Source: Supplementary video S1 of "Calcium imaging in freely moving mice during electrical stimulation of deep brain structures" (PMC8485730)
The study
The authors combine a head-mounted single-photon microscope with an electrode in the subthalamic nucleus, to image the dorsal striatum of mice, including mice with a one-sided 6-OHDA lesion (Parkinson's model).

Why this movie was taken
To show recording during free behaviour. The text cites "Video S1" for anaesthetised mice and "Video S2" for open-field behaviour; this file shows a moving mouse, so the numbering seems swapped. Whether this mouse is lesioned or stimulated is not labelled. Striatal cells express the calcium indicator GCaMP6m (AAV9, CAG promoter; brighter when calcium rises), viewed through a 1 mm GRIN lens. Top left: overhead view of the mouse, with a cable. Top right: raw fluorescence. Bottom left: ΔF/F, the relative fluorescence change. Bottom right: signals extracted by CNMF-E, an algorithm that separates single cells from background; the colours are not explained. Playback is labelled 8x speed; no clock or scale bar is visible in the frames supplied.

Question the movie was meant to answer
What does striatal calcium activity look like while the mouse behaves freely, and how, if at all, does it relate to movement?

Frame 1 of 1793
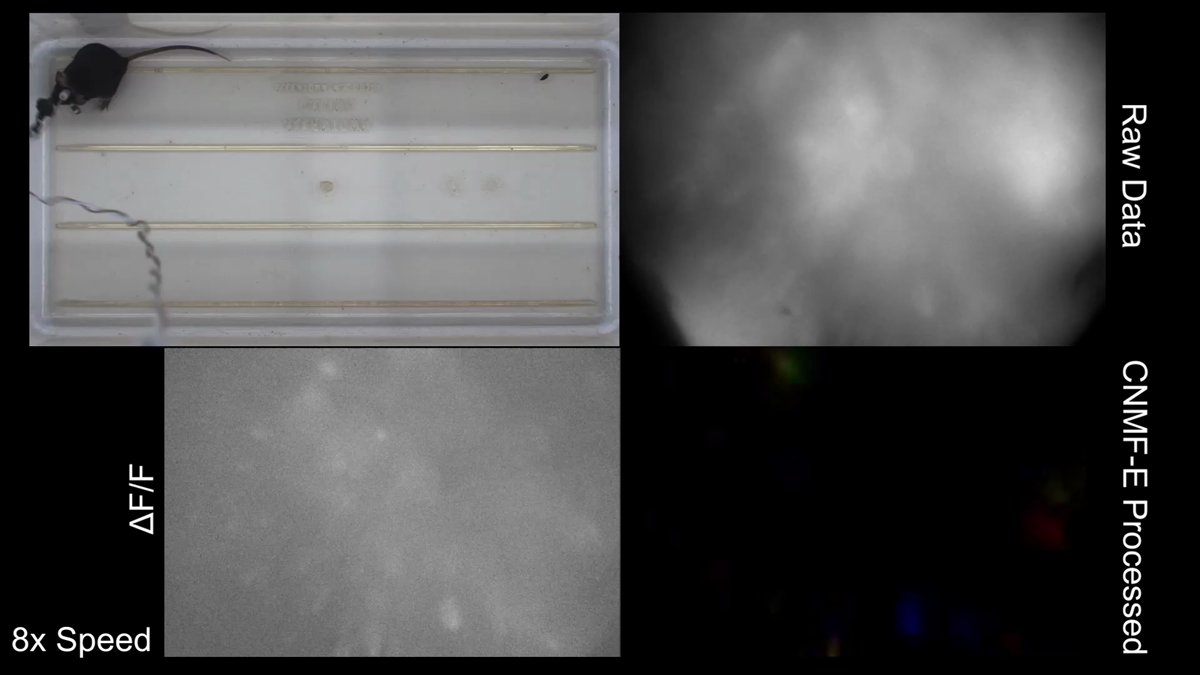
The dorsal striatum is the main input station of the basal ganglia. From other work, about 95% of its neurons are GABAergic spiny projection neurons, which cortical and thalamic glutamate drives to fire sparsely from a hyperpolarised rest. Dopamine biases them through D1 receptors in the direct pathway and D2 receptors in the indirect pathway; around movement onset, ensembles of both types become active. The subthalamic nucleus lies downstream in the indirect pathway. Stimulating it could reach striatum through network loops, antidromically activated axons, or a direct projection that mainly excites parvalbumin interneurons and rarely spiny neurons (PMC10327533). 6-OHDA would remove the dopamine input.

When these cells fire, calcium enters and GCaMP6m brightens, outlasting the spikes by a second or so. The CAG promoter does not separate D1 from D2 neurons, and interneurons or astrocytes may contribute.

At this moment the mouse is in a corner with its head against the wall; one frame cannot show whether it is walking, sniffing or resting. Only a few compact, probably soma-sized spots stand out in ΔF/F, and CNMF-E assigns signal to a handful of mostly dim sources, consistent with sparse activity. The broad raw glow probably mixes resting indicator fluorescence with out-of-focus neuropil, so it is not itself a map of firing. The test is whether these transients follow movement.

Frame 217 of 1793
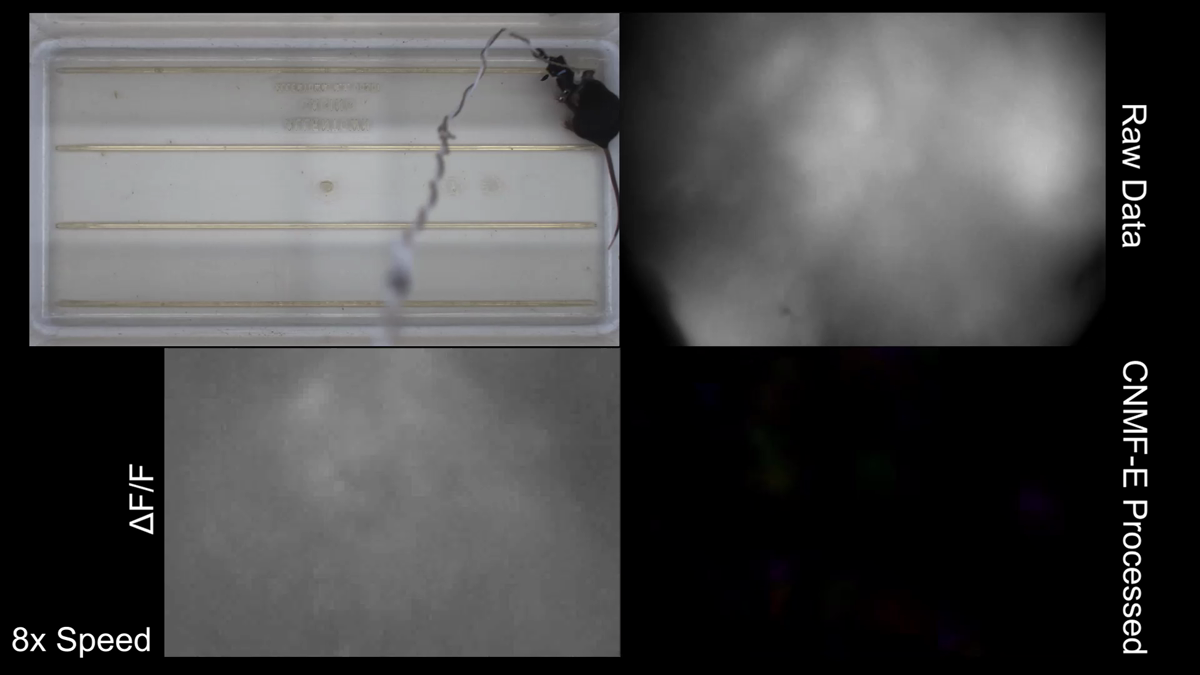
The striatal network is recruited broadly when the mouse turns and travels, then quiets once it settles, but brief shared rises also occur with the body in place. In its first corner the mouse twice swings its head off the wall, and ΔF/F rises across the field each time; after the second, one compact cell dominates. A longer rise starts as it turns out and runs along the end wall, and holds while it crosses to the opposite end, where CNMF-E finds its largest set of sources. Probably cortical and thalamic input drives many spiny neurons together, with neuropil adding the glow. The tissue moves sideways by less than one display pixel, so focus change is the likelier contaminant.

Activity does not stop at once. One more short rise accompanies entry into the next corner, and during the stay a local cluster fires anew as the head shifts. Otherwise the sources fade along a common slow decay, about 18 frames, as CNMF-E fits each cell as a decaying trace (PMC5871355), so lingering sources need not mean continued firing. Finally ΔF/F is diffusely raised with little CNMF-E signal, suggesting background or out-of-focus neuropil. One bout fits movement-linked activity but cannot establish it.

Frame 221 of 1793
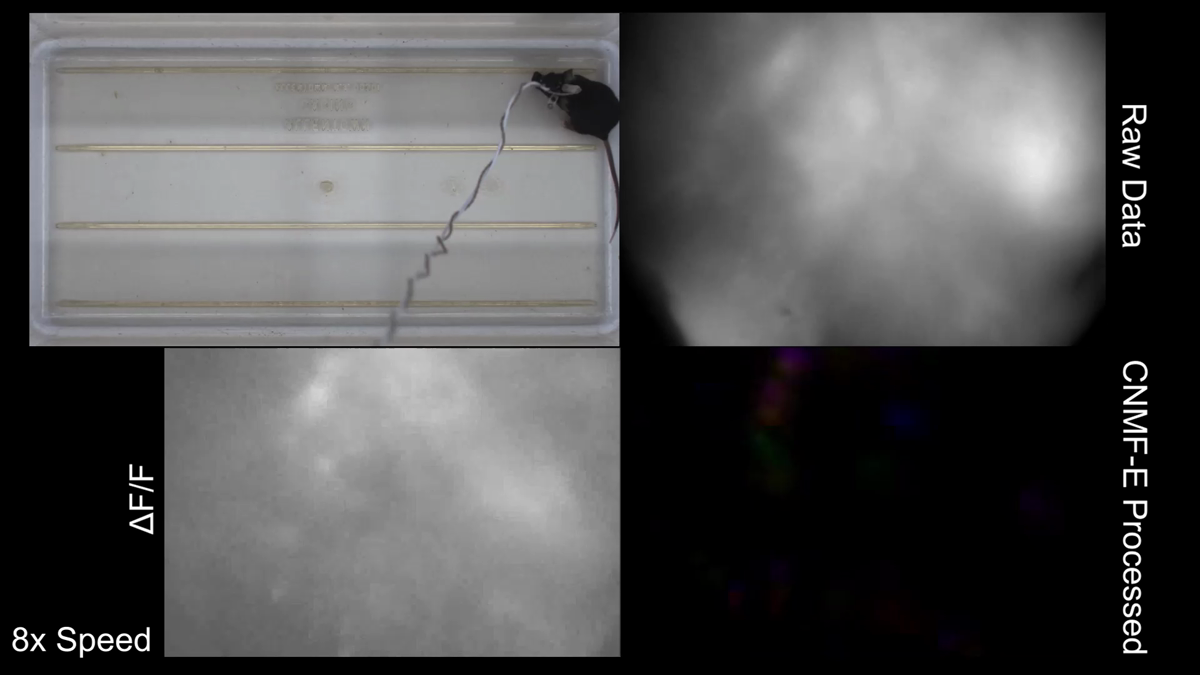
The striatal network becomes active again while the mouse stays in its corner, so walking across the cage is not required. Its head and tether shift but its body barely moves, supporting the earlier guess that small head or postural movements can accompany activity.

Most of the ΔF/F increase comes within the first half of this short interval. Calcium indicators rise quickly and decay more slowly, so this would fit a brief, shared burst of cortical and thalamic input. Only a local cluster of CNMF-E sources clearly strengthens, alongside compact ΔF/F spots, and one separate source appears. A few spiny neurons are therefore probably firing, while the broad glow, including a diffuse oblique band, more likely reflects neuropil calcium or many out-of-focus cells.

A small shift of the brain under the lens could also produce that band, so the cell-sized signals are the stronger evidence. Whether the movement came before the calcium rise cannot be resolved.

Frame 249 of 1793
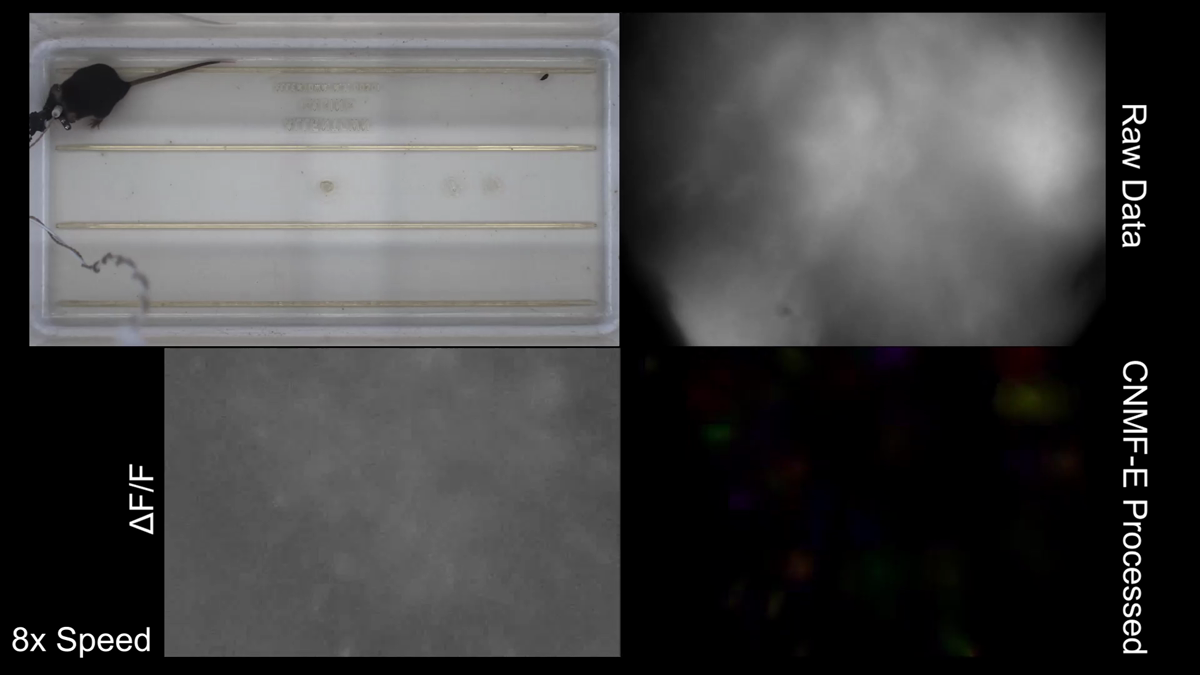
The striatum passes activity from one group of cells to another as the mouse runs the length of the cage, then quiets after it stops. The cluster active in the corner fades early in the run while separate compact cells brighten in ΔF/F. CNMF-E sources elsewhere strengthen mid-run, and another group peaks around arrival at the far wall. With the body nearly still there, ΔF/F falls across the field and the sources dim, as expected if firing drops and GCaMP6m signal decays.

Changing cortical and thalamic input probably selects different spiny neurons for running, stopping and head orienting; in other studies, distinct striatal ensembles accompany different actions. Tissue shift could alter the shared glow, but explains this staggered turnover less well.

The corner burst that I took as activity without walking came just before this run, so it may instead reflect preparation or initiation. This second bout strengthens the link with movement, without showing which drives which.

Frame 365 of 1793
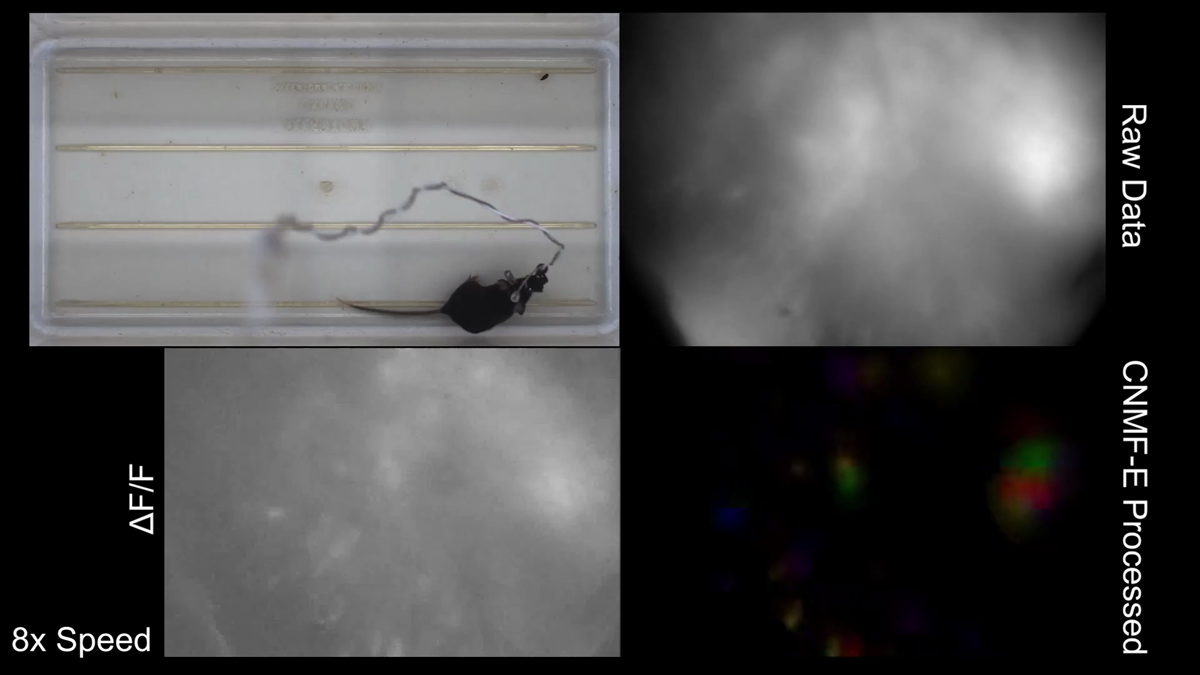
The striatum stays mostly quiet through a long pause, then is recruited strongly as the mouse sets off again, a third bout linking activity to locomotion. The quiet is interrupted about four times by small shared ΔF/F rises that last only a few frames while the body stays in place, with a few, changing cells brightening. Most fade without a run following promptly, so preparation for running need not explain every such rise.

ΔF/F jumps as the head swings round and the body starts to turn along the end wall, and it then stays on a high plateau all the way to the opposite end. Extracted sources build more slowly, roughly tripling in total signal over the run. Partly different sources dominate during the turn and at the far end, consistent with changing cortical and thalamic drive to spiny neurons during turning and running.

The strongest late signal is a broad patch whose CNMF-E sources are large and overlapping, so they probably combine several neurons with out-of-focus neuropil. Smaller spots elsewhere better support somatic firing. ΔF/F and the turn change together in the available frames, so whether activity led the turn remains unresolved.

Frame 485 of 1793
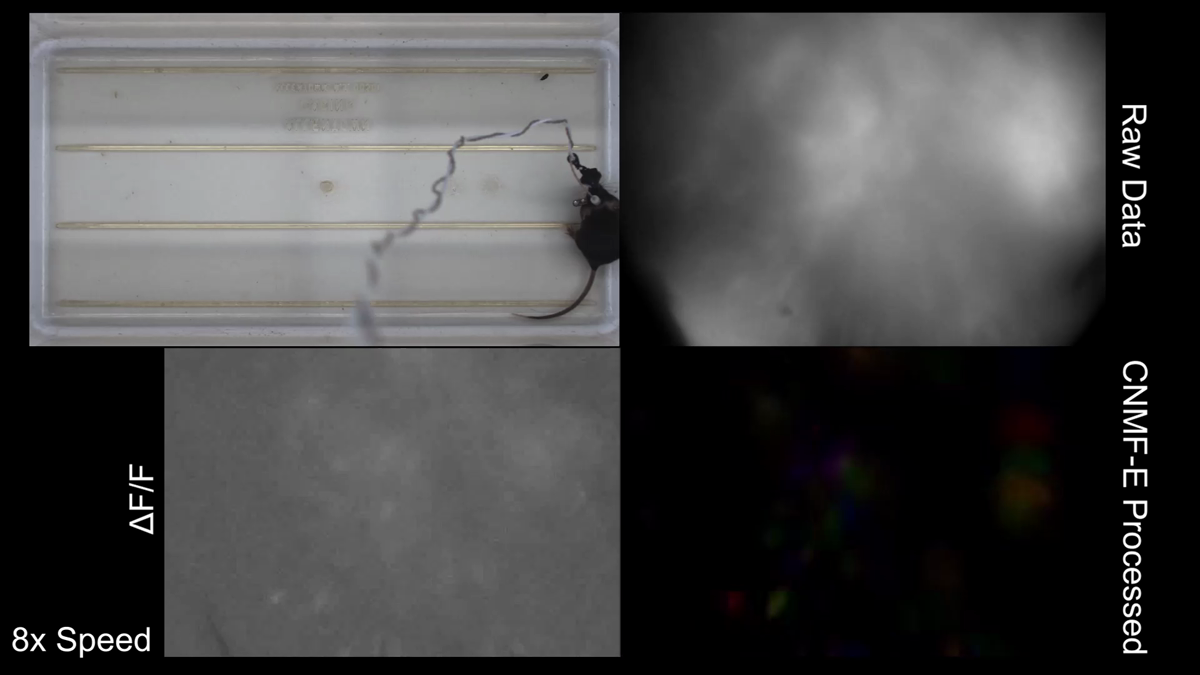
Striatal activity follows the phase of this tour around the cage rather than simply whether the mouse is travelling. ΔF/F first peaks in the corner that ended the crossing, then falls as the mouse goes up the end wall. A small rise at the next corner fades along the long wall, although scattered CNMF-E sources persist. The glow rises briefly at the far corner, then reaches its highest level so far once the mouse has turned back and is crossing the open floor, with strong groups of sources peaking a few frames later. Back in its starting corner, the glow has collapsed while a local patch fades slowly, as indicator decay would allow; along the end wall, nearly everything is dim.

Cortical and thalamic drive to spiny neurons is therefore probably strongest around reorienting or starting a new run, and weaker later along the walls. This qualifies my earlier link with locomotion: travel alone does not guarantee a large response. The mouse passes the same wall in nearly the same posture twice with different activity, so place or posture alone is also insufficient. Neuropil or focus change may inflate the peak glow, but changing source groups still suggest ensemble turnover.

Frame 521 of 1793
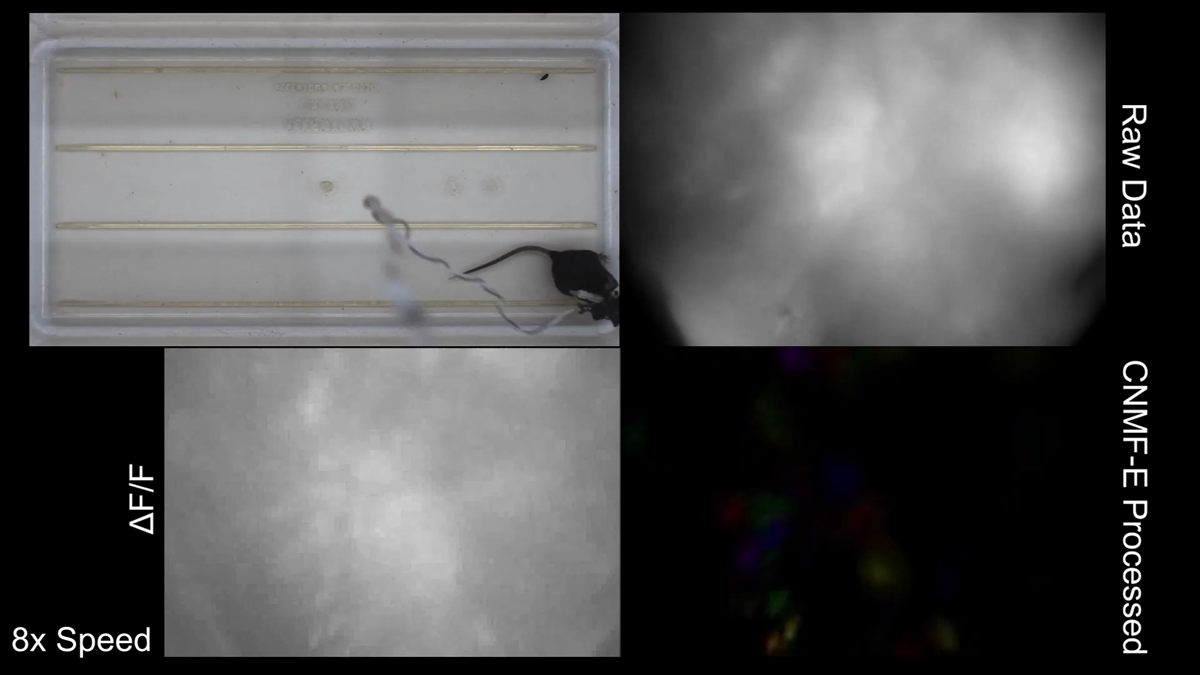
The striatum goes from near silence to a widespread calcium rise as the mouse turns around at the end wall, which supports the idea that reorienting recruits it strongly even without a run. While the body stays put, the remaining CNMF-E sources fade, including the large lateral patch. Head and tether shift in this period with little response, so small head movements, which I earlier thought might suffice, do not reliably evoke activity.

The head then swings back along the wall while ΔF/F is only slightly raised. The strong rise is seen once the body has turned to face the corner. Movement is thus visible before the main rise, but indicator lag means firing could have begun earlier.

A mostly different group of sources is now active and the lateral patch stays dark, which fits a new ensemble of spiny neurons selected by cortical and thalamic input. These sources are modest beside the glow, so neuropil, out-of-focus cells or tissue shift during the turn probably contribute much of it.

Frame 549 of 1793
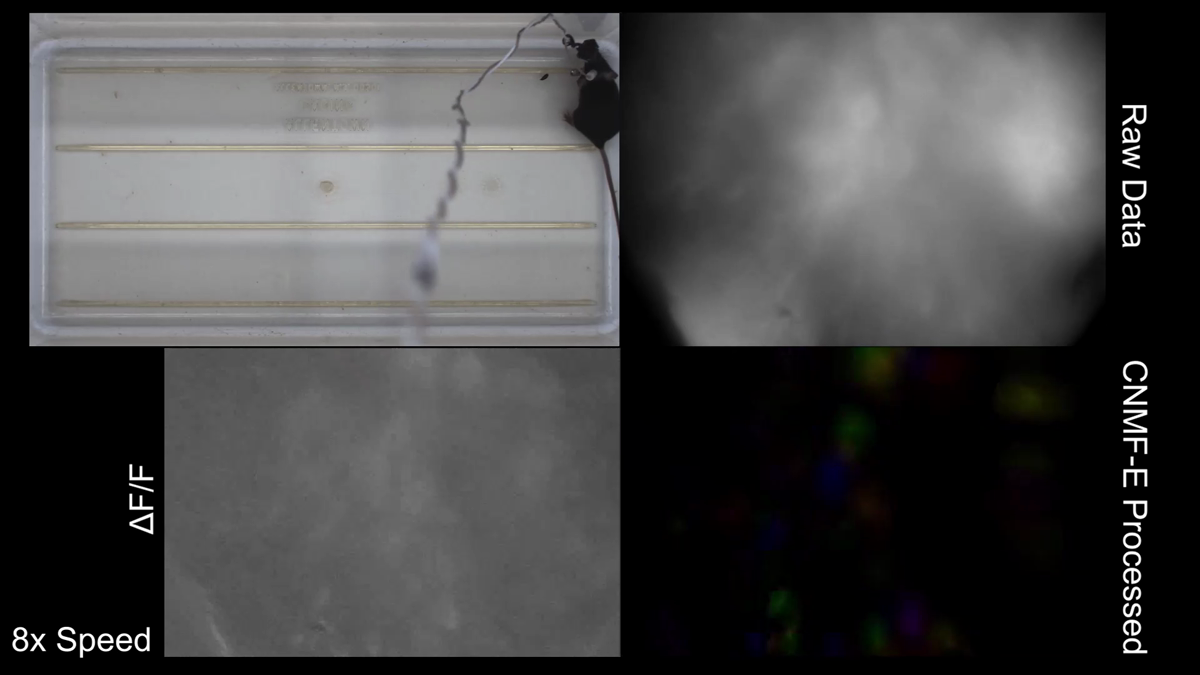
The striatum passes activity between groups of cells as the mouse reverses direction and makes a short run along the end wall, then quiets once it stops in the next corner. The shared ΔF/F rise dips as the mouse turns out of its corner, then peaks again as its head swings toward the side wall. Lateral sources that were dark now join in. As the mouse heads along the end wall, the glow is already falling, yet other CNMF-E sources strengthen, so the summed signal hides a handover between ensembles. Cortical and thalamic input probably selects these spiny neurons for successive parts of the turn and run.

The brightest oblique ΔF/F patch matches only a dim extracted source, suggesting neuropil or out-of-focus cells. A streak at the field edge hints at tissue shift, but it remains after the glow collapses, so shift alone is unlikely to explain the glow.

With the body still, glow and sources fade together, as expected from reduced firing and GCaMP6m decay. This again ties the strongest response to reorienting.

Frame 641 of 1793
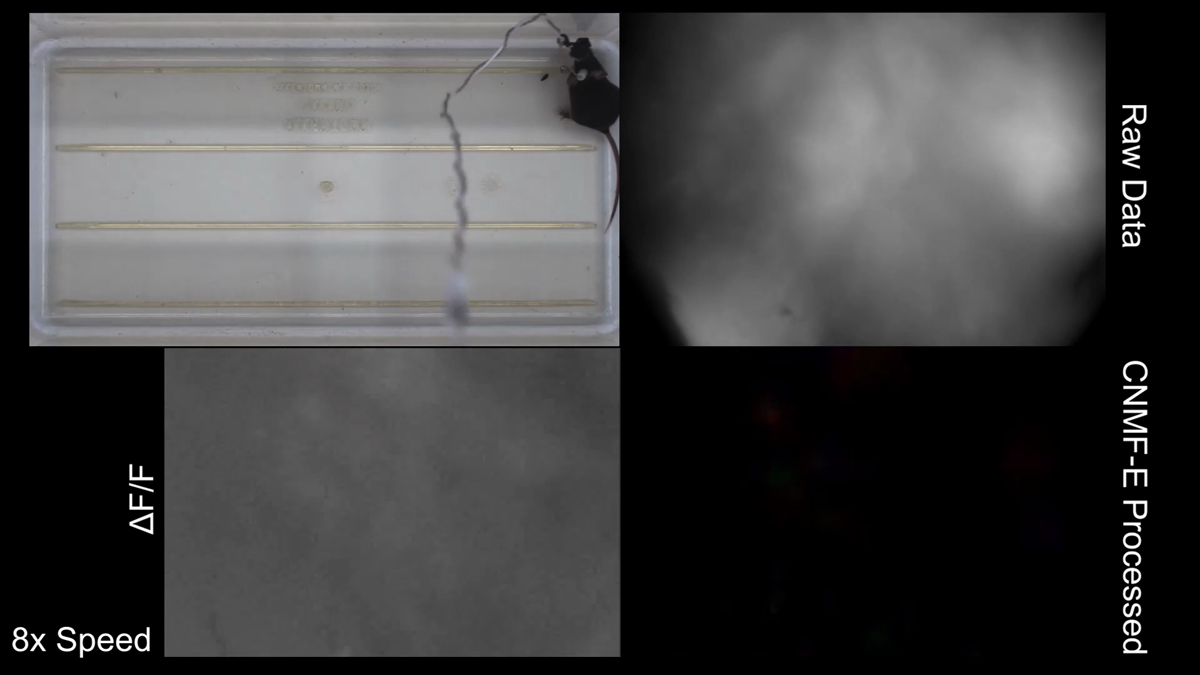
The striatum answers one head swing with a brief shared rise, then winds down to near silence while the mouse stays in its corner. As the head swings off the end wall to point along the adjoining long wall, body in place, ΔF/F jumps by about a third and loses most of that gain within about three frames; no run follows. Much later the head returns to the end wall and ΔF/F stays near its lowest. Reorienting the head can therefore engage this network without a turn of the body, but not every head movement does. Direction, or an intention to leave the corner, may matter, though two swings cannot decide.

The rest of the decline is not uniform. Small, changing groups of CNMF-E sources brighten weakly before nearly all go dark, so a few spiny neurons probably still fire sporadically as shared cortical and thalamic drive wanes. At ordinary playback rates this spans tens of seconds, too long for GCaMP6m decay alone. The initial rise, by contrast, falls faster than cell-sized signals usually do here, so neuropil or focus change may carry much of it.

The edge streak comes and goes without restoring the glow, further evidence that tissue shift and the shared signal can separate.

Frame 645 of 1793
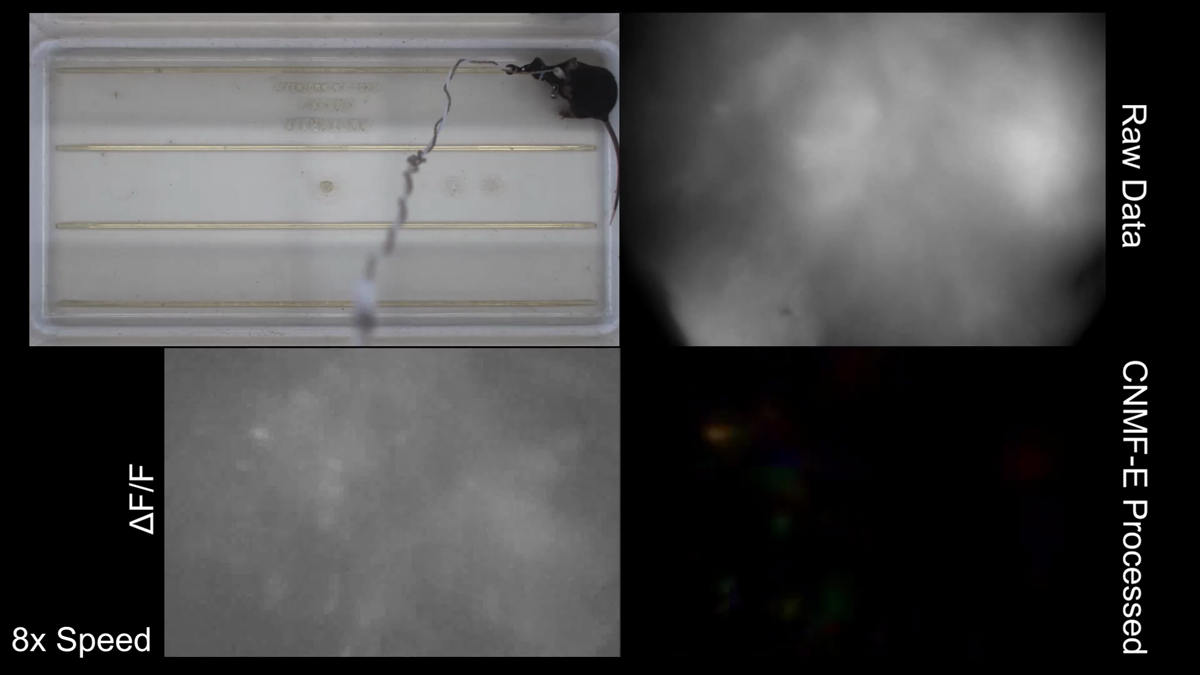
The striatum switches from near silence to shared activity as the mouse swings its head and forebody off the end wall to point along the long wall, while its rump stays in place. The same swing brought a brief rise at the start of this pause, whereas the swing back to the wall did not. That supports my guess that orienting out of the corner, perhaps preparing to leave, matters more than moving the head as such. One compact cell brightens first in ΔF/F, matched by a CNMF-E source, while the mouse is still in its resting pose; it sits exactly where the single dominant cell of the first corner did. The tether has already shifted, however, so a small head movement may have begun. Once the head has swung, that cell is brighter, several other sources have joined and the glow has risen across the field.

Cortical and thalamic input probably recruits a few spiny neurons early, then a wider group as the swing proceeds. The early cell is suggestive, but one cell cannot show that striatum initiates the movement.

The diffuse oblique band brightens with almost no change in the nearby extracted sources, so neuropil or out-of-focus cells probably dominate there.

